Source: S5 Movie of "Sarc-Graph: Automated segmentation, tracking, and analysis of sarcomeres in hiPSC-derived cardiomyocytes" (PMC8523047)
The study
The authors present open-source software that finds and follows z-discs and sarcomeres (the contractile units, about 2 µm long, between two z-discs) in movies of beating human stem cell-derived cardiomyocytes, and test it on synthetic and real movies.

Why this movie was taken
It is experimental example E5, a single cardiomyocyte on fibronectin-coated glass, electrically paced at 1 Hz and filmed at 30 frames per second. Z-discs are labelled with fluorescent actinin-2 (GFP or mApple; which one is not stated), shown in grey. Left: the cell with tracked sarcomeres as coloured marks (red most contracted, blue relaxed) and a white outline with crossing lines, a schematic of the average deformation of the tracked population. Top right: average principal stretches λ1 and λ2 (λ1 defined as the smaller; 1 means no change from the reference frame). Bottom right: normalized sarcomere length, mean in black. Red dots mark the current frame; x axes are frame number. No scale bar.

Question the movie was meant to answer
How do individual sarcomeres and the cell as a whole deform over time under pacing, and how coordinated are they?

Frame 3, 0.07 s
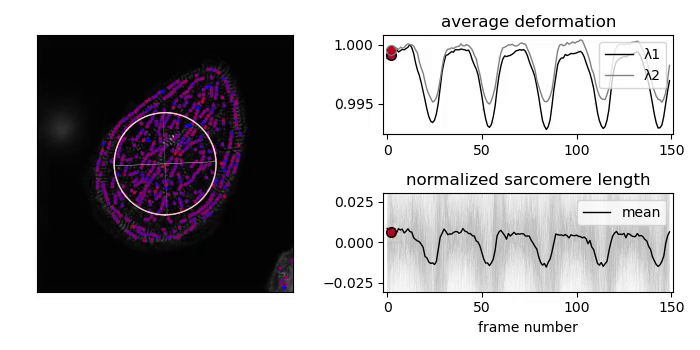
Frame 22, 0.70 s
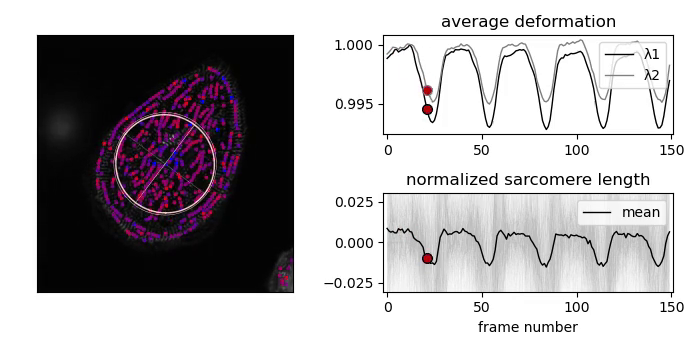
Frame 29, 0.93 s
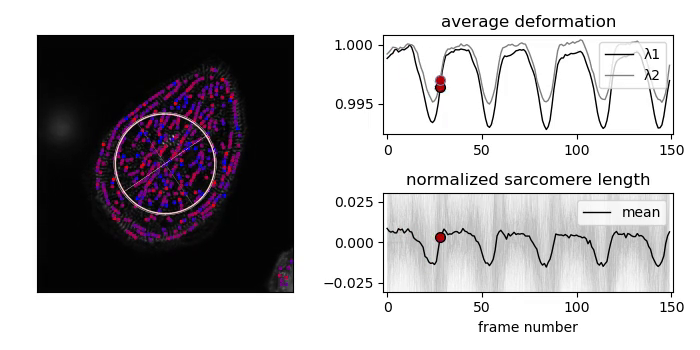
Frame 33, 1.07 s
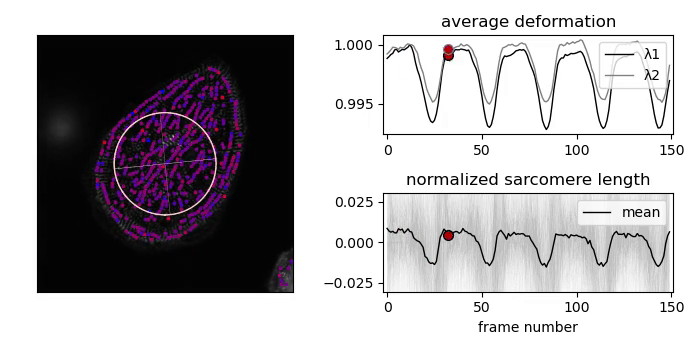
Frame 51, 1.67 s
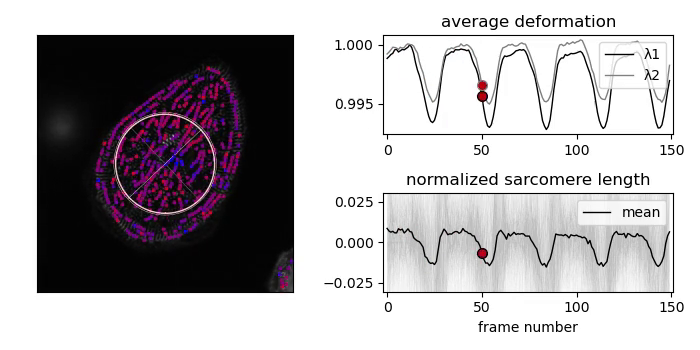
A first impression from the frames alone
Fixed marginal sites appear to run in antiphase: short at rest, long at peak systole. Seen: a sarcomere mark at one marginal location reads as contracted in many resting frames (0.07, 1.27, 1.40, 2.10, 2.27, 2.40, 3.04, 3.24, 3.40 s). Strongly relaxed marks appear at about the same place at peak (0.83, 1.77–1.83, 2.74 s). A second site slightly nearer the taper is contracted at rest (0.27, 1.40, 2.27, 2.40 s) and relaxed near peak (1.77, 3.80, 4.80 s). Neighbouring marginal sarcomeres change much less. Inference: these may be weak or non-contractile links that series neighbours extend in every beat, such as immature sarcomeres, myofibril ends at adhesions, or sites where a sarcomere could be inserted. The notes mention scattered relaxed marginal sarcomeres at peak, but not persistent sites with inverted cycles.

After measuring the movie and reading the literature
Two "antiphase" edge sites are mostly tracking flicker
Two spots at the edge of one beating heart cell that seemed to lengthen whenever the cell contracted do not do so reliably: one mark flips between "short" and "long" from frame to frame even at rest, with only a weak and incomplete tie to the beat, and the other is several marks a few pixels apart.

The claim was that two places in the marginal myofibrils run backwards, short at rest and long at systole. Neither (0 of 2) does so in all five beats. Raw sarcomere lengths and track identities, which would decide it, are not available.

Site 1, at (224,195), matches the first reader's named frames. Over all 150 frames it flickers between extremes even at rest: strongly red in 32 of 69 resting frames and strongly blue in 19. In 17 of 56 consecutive resting pairs it jumps by more than 0.8 on a scale of -1 to 1, with steps about twelve times those of neighbouring marks.

Some evidence goes against calling this pure noise. Its correlation with the cell is negative in 4 of 5 beats and reversed in the fifth; shifting phases within beats gives p of about 0.05, and red is rarer at peak (3 of 25 frames). The grey surroundings of red and blue resting frames differ slightly more than chance (11 of 312 pixels, p = 0.024), though far less than in contraction (164 of 312). So a small motion or image change may tip the segmentation, or a poorly tracked real site may lie beneath. I favour unstable z-disc pairing (about 75%). This is inference, because the overlay covers the discs.

Site 2 is mostly different marks: resting red near y = 162, peak blue near y = 169-173, about two mark spacings apart. A smaller blue mark at the resting spot appears in some peak frames, but that spot is also blue at rest in later frames. This meets the stated refutation, that marks belong to different pairs.

The method can see real inversion. In this cell 27 of 337 mark sites read longer at systole in every beat, against about one expected. In the other four movies the counts do not exceed surrogates, so this holds for one cell only. Nothing shows that these are weak links, adhesion ends or insertion sites, and neighbours do not shorten more.

The source paper reports low synchrony in this cell and plots pair correlations down to about -0.85 in Fig 9. Fig 1 shows the same cell in one frame. The nearest known work, PMC13574337, already describes sarcomeres lengthening during contraction, more consistently on stiff substrates.

Verdict: the marks are there; a persistent inverted cycle at these sites is not shown; the biological reading is unsupported and nothing new remains for them.

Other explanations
(1) Weak or non-contractile link stretched by series neighbours in every beat: fails in beat 5 at site 1 and in place at site 2; a weak link tracked badly would look like site 1 in beats 1-4, so about 12% for site 1 and 5% for site 2. Causes (immaturity, adhesion ends, insertion) are untested. (2) Real fast stochastic length oscillation: published in hiPSC-CMs on gels; repeated single-frame reversals at rest beside steady neighbours fit poorly, but the slight grey change keeps it open, about 8%. (3) Contraction biasing which z-disc contour is chosen: part of the best explanation. (4) Splicing or repeated frames: frame differences vary smoothly with the beat; unlikely.

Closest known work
PMC13574337 (opened) is nearest: hiPSC-CM sarcomeres on gels of 5-85 kPa elongate beyond rest while the myofibril contracts, with heterogeneity 'increasingly static' on stiffer substrates; it cites earlier models in which weak sarcomeres are consistently stretched by strong ones. Same: individual sarcomeres lengthening at systole, some repeatably. Differs: patterned gels rather than glass, dedicated tracking. PMC8523047 (source, opened): low synchrony and negative pair correlations in this cell. PMC13542557 and PMC7687892 (not opened, listing only): oscillations in warmed neonatal rat cells. PMC13307558 (not opened, listing only). Left as new: nothing for the two named sites; for other marks, only their position and repetition in one cell.

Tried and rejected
Corrected: my first draft said antiphase marks recur in 3 of 4 other movies; surrogates show no excess there. It called the grey image 'almost the same' in red and blue frames; a label-permutation null shows a slight excess, p = 0.024. It also left out that site 1 has negative r in 4 of 5 beats. Rejected as causes: spliced or repeated frames, mark movement between states. Stronger shortening beside antiphase sites was not found: neighbours within 10 px average r 0.12 against 0.27 overall. A sharp look at the z-discs at the sites is blocked by the overlay.

